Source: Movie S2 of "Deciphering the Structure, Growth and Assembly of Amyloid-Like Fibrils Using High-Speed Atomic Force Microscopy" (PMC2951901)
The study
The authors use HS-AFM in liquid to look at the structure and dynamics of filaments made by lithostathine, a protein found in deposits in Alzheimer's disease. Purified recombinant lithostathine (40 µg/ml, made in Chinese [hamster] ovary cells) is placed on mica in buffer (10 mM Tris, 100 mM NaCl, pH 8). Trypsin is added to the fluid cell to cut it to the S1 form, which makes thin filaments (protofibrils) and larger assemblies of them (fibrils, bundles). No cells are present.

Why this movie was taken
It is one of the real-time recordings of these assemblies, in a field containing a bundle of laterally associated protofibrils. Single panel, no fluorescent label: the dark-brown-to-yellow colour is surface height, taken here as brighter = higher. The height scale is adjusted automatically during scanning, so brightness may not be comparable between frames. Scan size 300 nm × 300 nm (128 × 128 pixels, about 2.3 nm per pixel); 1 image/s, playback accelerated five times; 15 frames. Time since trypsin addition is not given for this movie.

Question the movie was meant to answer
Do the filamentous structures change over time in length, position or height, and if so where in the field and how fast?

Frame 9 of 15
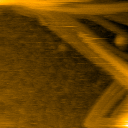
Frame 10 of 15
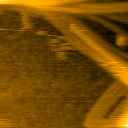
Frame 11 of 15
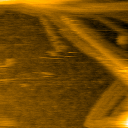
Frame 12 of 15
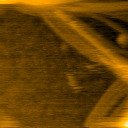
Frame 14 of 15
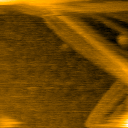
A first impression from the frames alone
The bundle flank narrows, a side filament splays out, and the flank then fills back to near its former line. Seen: the flank retreats about 12-13 nm near the upper assembly in frame 10. A side filament about 13 nm wide, joined at the upper end, lies beside it in frame 11 and is gone in frame 12 as the upper flank moves out again. The lower flank follows by frame 14. Inference: a thin group of protofibrils unzips and rezips sideways within about 4 s, so lateral contacts in a mature-looking bundle would be reversible. A new filament docking into the vacated edge is the main alternative.

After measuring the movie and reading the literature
A loose filament docks and widens a bundle
In one recording, the edge of a flat bundle of lithostathine filaments briefly loses a strip about 50 nm long and 9 nm wide, and within about two seconds a loose filament has disappeared from beside it and the bundle is about 7 nm wider than before, rather than back to its old line.

What cannot be settled comes first: this is one event in one movie, with one scan direction and no force series, so its cause is untested, and the filament cannot be followed individually at one image per second.

The movie was made to show a protofibril growing on top of a flat bundle. At frames 10-12 something else happens on the bundle's open side. The first reader saw the edge retreat, a filament splay out and the edge return, and inferred a group of protofibrils unzipping and rezipping.

The retreat is real but local. After drift correction the edge in frame 10 lies 7-11 nm inside its old line over the top 50 nm, about 4-5 times the frame-to-frame scatter, and steps abruptly back below that; in frame 11 the missing strip is about 35 nm long. The loose filament is also real.

The return to the former line is not what the pixels show. Over s = 75-117 nm the bundle measures 52.4 ± 0.9 nm in frames 1-9, 53.0 and 52.9 nm in frames 10-11, and 58.2-61.8 nm in frames 12-15. All four later frames exceed all eleven earlier ones at three thresholds, and the far edge is still. Height-normalised area rises too, and a neighbouring fibril shows no step. Drift across the oblique edge hides this gain in the raw frames. Two results go the other way: at s = 113-131 nm three of four later frames show no widening, and a noisier gradient measure does not resolve the step.

Material that left and came back would restore the old width; this middle part gained about 7 nm without first losing anything. The gain is near one protofibril (9.9 ± 2.8 nm). The simplest inference is that a loose protofibril docked on the flank. Movie S3 holds one similar arrival, with the same kind of kink and streaks, settled one frame later. Loosening of the bundle remains possible: a groove deepens in the upper part after the event.

What remains of the first reader's idea is the top 50 nm, where part of the edge did leave and its place was filled by frame 12. Whether the same strip returned cannot be told.

The source paper, the nearest known work, already describes zipper-like association, loose attachment to mica and sweeping by the tip, but not this event. RolA rodlet bundles showed no dissociation. I rate this a new instance of known docking, with a weak, single hint of edge exchange.

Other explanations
1. The same group unzips and rezips (first reader). As the whole event about 0.1; as a contribution in the top 50 nm about 0.3. For: real local loss and refill; a groove about 10 nm in from the old line deepens from -3 to 7% of height in frames 1-9 to 7-23% in frames 12-15, near where the retreated edge lay, as a loosely refilled seam would. Against: ends wider; gain without prior loss at s = 75-117 nm.

2. Unzip-rezip with slack, bundle loosened or bowed outwards. About 0.15. For: gently bowed final outline; the deeper groove; no widening at s = 113-131 nm, so the excess may be confined to the middle. Against: equivalent area rises, with no gap seen at s = 75-117 nm.

3. The outer protofibril breaks and its blunt end regrows. About 0.1. For: sharp lower end of the notch, at about 50 nm in frame 10 and 35 nm in frame 11. Against: two frames only, during a disturbance; does not explain the widening.

4. Artefact (drift, line levelling, feedback undershoot, height scaling). About 0.1 for the notch, 0.05 for the widening. For: mobile material in the same scan lines; baseline shifts there. Against: 4-5 SD with a normally sharp edge; widening holds at three thresholds and is drift-free; control fibril has no step.

Tip forcing as trigger is likely in all and untested.

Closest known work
PMC2951901 (source, opened; nearest): same protein and recording; reports zipper-like lateral association and tip sweeping. Left as new: one instance of a local edge loss in a flat bundle followed within about 2 s by refilling and net widening.
PMC12912973 (opened, passages): HS-AFM of hydrophobin RolA rodlets, which associate laterally and elongate within bundles; states that no dissociation of bundles into individual rodlets was observed. Differs: another protein, about 9 nm/min growth, no edge strip leaving.
PMC7352471 (opened, passages): HS-AFM review of amyloid-beta and amylin; cites the lithostathine paper for elongation and stacking. The dissociation in the passages read concerns aggregates, not bundle edges.
PMC7898819 (abstract in search only, not opened): amyloid-beta protofibrils bind the sides of fibrils.
Six searches found no report of a bundle edge opening and refilling within seconds; they cover open papers, titles and abstracts only.

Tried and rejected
Raw edge positions along image rows: confounded by drift and the side filament. Narrow-window gradient width: noisy, lower-half SD 3.9-5.0 nm, does not resolve the step; replaced by pooled threshold width. Widening along the whole flank: dropped, since it fails at s = 113-131 nm. Upper-segment area in frames 10-11: spoiled baseline. Automatic detection of the stacked protofibril's tip: failed in most frames; its ridge begins near s about 50 nm in frame 10, close to the notch end, but further up in frame 11, so a causal link was not claimed. Mica particle as second drift reference: lost under the filament in frames 10-11; its later drift of up to 4 nm towards the flank is biased by the flank itself, so the width measurement, not the drift correction, carries the claim.

